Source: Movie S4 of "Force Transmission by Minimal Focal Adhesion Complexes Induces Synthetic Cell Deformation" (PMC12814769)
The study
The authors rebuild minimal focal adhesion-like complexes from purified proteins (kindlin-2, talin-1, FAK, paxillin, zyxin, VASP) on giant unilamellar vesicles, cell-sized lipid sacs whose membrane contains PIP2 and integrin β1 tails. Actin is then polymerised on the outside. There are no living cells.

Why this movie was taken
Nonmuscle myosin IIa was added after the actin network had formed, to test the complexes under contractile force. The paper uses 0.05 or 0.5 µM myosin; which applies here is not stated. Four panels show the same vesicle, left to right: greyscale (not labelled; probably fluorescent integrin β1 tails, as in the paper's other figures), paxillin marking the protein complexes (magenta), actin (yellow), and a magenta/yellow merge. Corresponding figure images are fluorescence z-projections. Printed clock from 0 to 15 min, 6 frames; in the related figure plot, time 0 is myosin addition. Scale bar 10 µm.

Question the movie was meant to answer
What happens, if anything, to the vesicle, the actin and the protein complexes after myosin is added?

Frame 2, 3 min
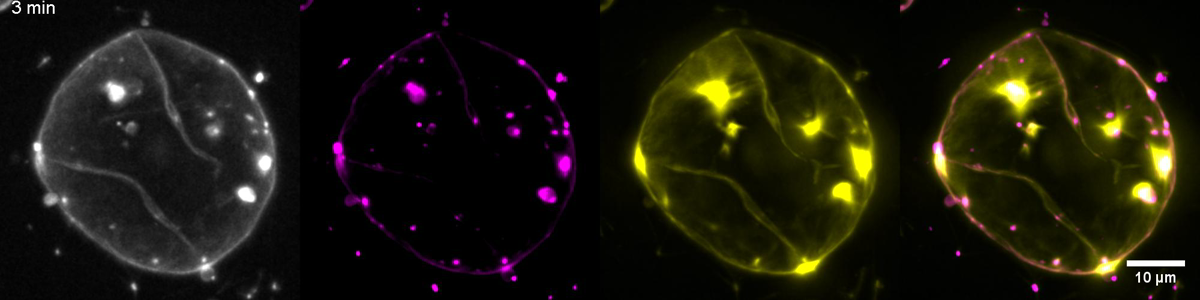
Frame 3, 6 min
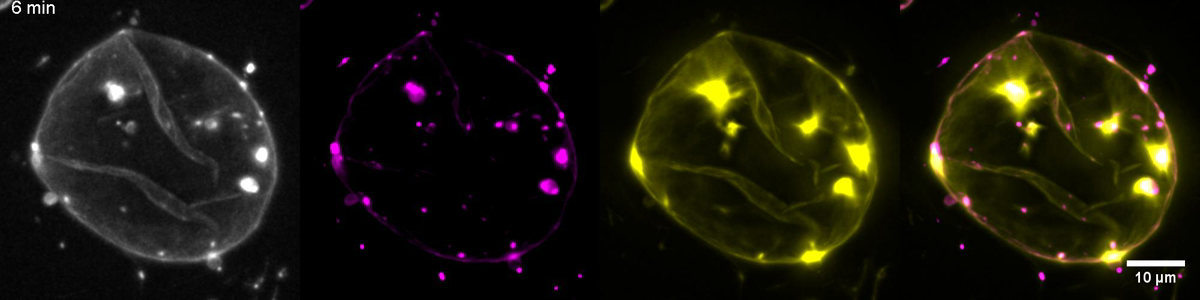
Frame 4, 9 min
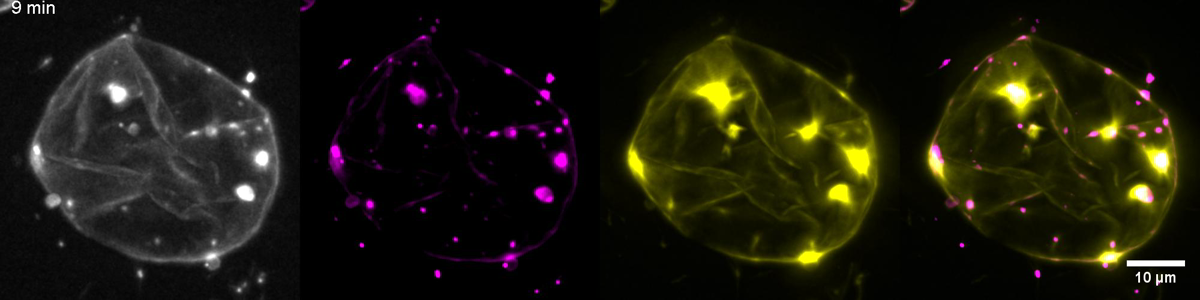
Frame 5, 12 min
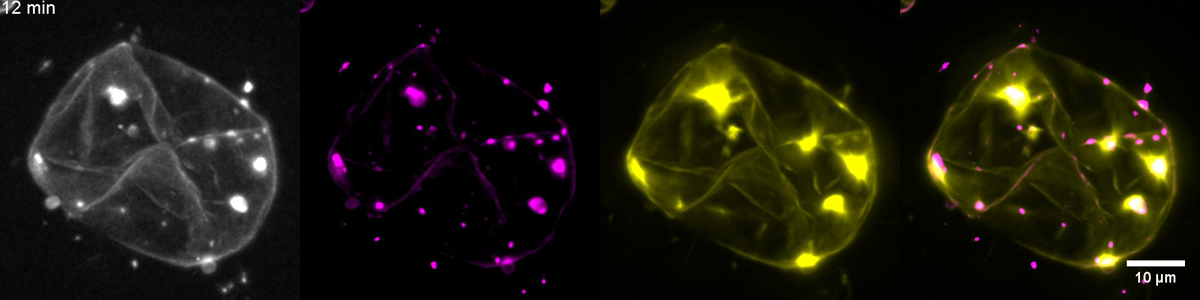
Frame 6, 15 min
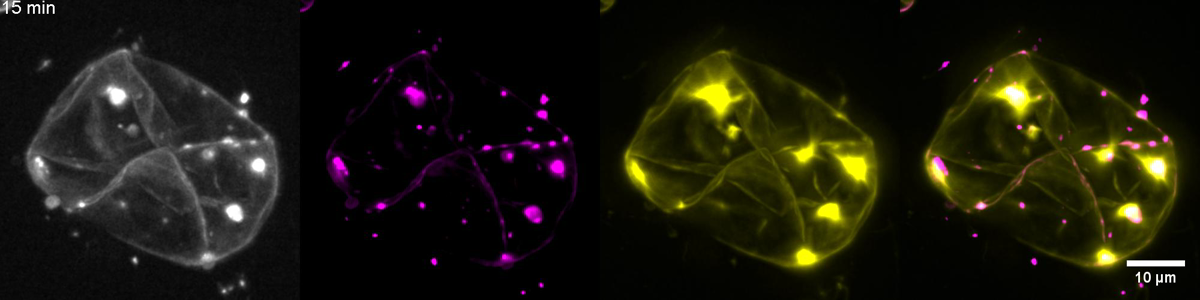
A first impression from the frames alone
Fold network coarsens into a few sharp creases sharing a vertex, as an elastic shell would. Seen: at 9 min many weak folds branch and cross. At 12 min fewer, sharper lines meet at one junction, and at 15 min they are straighter and stronger in integrin, paxillin and actin, with smoother panels between them. Established: a fluid bilayer alone has no in-plane shear rigidity and does not normally hold long-lived ridges and vertices, whereas a thin elastic sheet under confinement or volume loss focuses strain into them. Inference: the actin and adhesion-protein coat probably gives the vesicle solid-shell mechanics, and crumpling energy condenses between 9 and 12 min. This could be a mechanical output of the minimal adhesions beyond simply holding actin, but deflation of a passive coated shell could give the same pattern.

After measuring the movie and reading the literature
Sharp folds appear, but fold network doesn't coarsen
In one coated artificial vesicle given a muscle-like motor protein, a few sharp creases formed and met near the middle, but the older weak folds did not merge away, so the claimed simplification of the fold pattern is mostly not there.

The tests that would decide the mechanism are missing: an anchored vesicle in myosin mixture without motor, motor inhibition, 3D stacks and a stiffness measurement. What follows concerns one vesicle.

The vesicle in Movie S4 carries actin anchored to adhesion-protein clumps and received 0.5 uM nonmuscle myosin. The first reader saw weak folds at 9 min coarsen into a few sharper, straighter creases meeting at one point, and read this as an elastic shell focusing its strain.

Coarsening came out against the claim. With rim and condensates masked, fold length goes 905, 994, 905 px in integrin and 860, 900, 797 px in actin from 9 to 15 min. The same ruler readily finds the earlier rise from 325 to 905 px in integrin. Ridge strength does not become more concentrated, junctions do not fall, and weaker folds remain. Actin pieces fall from 17 to 10, and panel-normalised integrin length falls 14% while interior area falls 16%; these are the only weak support. One of four creases straightens, and panels do not get smoother.

What is there: by 12 min a strong arch rises to a central junction, in three channels, and remains at 15 min. Paxillin and integrin contrast is higher than in the shorter 9-min precursors; actin gains little.

Depth is a problem. The centre is dark until 6 min, then more than doubles in brightness at 9 min. In a z-projection this suggests the top of the vesicle sank into view, so part of the 9-min network may be newly visible surface.

The best reading is contraction-driven infolding. The outline shrinks and the lower-left edge loses its paxillin rim as the arch appears. Outer crease ends at 15 min lie within 1.3 um of paxillin spots, mostly closer than chance, although ends were hand-picked and one end at 12 min was not. The junction is no closer to a spot than chance, and my earlier figure of 4 um was too large.

The paper already reports crumpling with folds between condensates and shows this vesicle in Fig 4b. Its no-complex control does not fold, but does not exclude deflation of an anchored shell. Elastic-shell crumpling of deflated actin-coated vesicles is already described in PMC6301914.

A junction appears in 1 of 2 whole myosin-treated vesicles: S3 forms one main crease instead. S2, without myosin, has none. What remains is one junction in one vesicle, cause untested.

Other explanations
1. Solid-shell mechanics materially shape the ridges and junction, with contraction as load (about 30%; compatible with the best reading, so numbers need not sum to 1). For: creases and a junction that persist 3 min; the junction is not specially placed on a condensate; beta1-tail mobile fraction falls to 0.47 on flat bilayers after actin; actin-shell vesicles described as crumpling like elastic shells. Against: no coarsening and no rise in ridge concentration; 3 of 4 creases do not straighten. FRAP does not measure shear elasticity.
2. Folds entering or leaving imaged depth (about 60% as contributor, 15% as whole explanation). For: central brightness jump at 9 min; z-projection, Leica Thunder system. Against: the arch appears in three channels with a matching change in outline. Not testable without z-stacks.
3. Osmotic deflation of the coated shell, motor-independent (about 15% as main cause). For: the mix adds methylcellulose, creatine phosphate and glucose. Against: Fig S5a vesicles are round in the mixture without NMM2, but they lack the anchoring complexes, so the needed control is missing.
4. Superposed top and bottom surfaces making a false junction (about 25%). For: projection. Against: the two arch arms join continuously in paxillin; contact of the upper and right lines in 3D is unknown.

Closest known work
PMC12814769 (opened, source): same vesicle; crumpling and folds between condensates reported; fold count, junction and shell mechanics not analysed.
Nearest other paper opened, PMC6301914: actin-coated vesicles under osmotic deflation end with many invaginations, 'resembling a crumpling transition of an elastic shell'; passive coats change abruptly, myosin-containing ones continuously. Same: actin shell on a vesicle, crumpling. Differs: osmotic load, actin under the bilayer on the inside, no minimal adhesions.
Left as new: only one several-crease junction seen in one vesicle in two frames, with outside adhesion-anchored actin and myosin; its mechanism is untested.
PMC11236970 (opened for passages): internal actin architecture controls myosin-driven liposome shape; it cites Ito et al. 2015, 'Wrinkling of a spherical lipid interface induced by actomyosin cortex', not found by search and not read; it could be closer.
Abstracts only: PMC6018151 (contractile actomyosin sheets buckle); PMC9060670, PMC6447532 (crumpled sheets).

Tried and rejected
Corrected after the first hand-in: a check gave the nearest condensate to the junction as about 4 um, but its size and brightness cut-offs missed a smaller paxillin spot. Repeated with four thresholds and random-point comparison: 2.9, 2.1, 2.4 um at 9, 12, 15 min at threshold 60, and 1.3, 2.1, 1.0 um at the lowest threshold, where line fragments may count as spots. I therefore no longer claim the junction is far from condensates.
Ridge detection including the rim mixed outline with folds; repeated with rim and condensates masked. The 15-min left-fold trace in a check jumped to the rim; discarded and retraced. S3 ridge counts include clock text and internal-vesicle edges, so S3 was judged by eye. Numerical matching of figure to frames failed: the listing came back empty. Saturation covers about 1% of integrin and 3-4% of actin pixels, apparently mostly condensates.

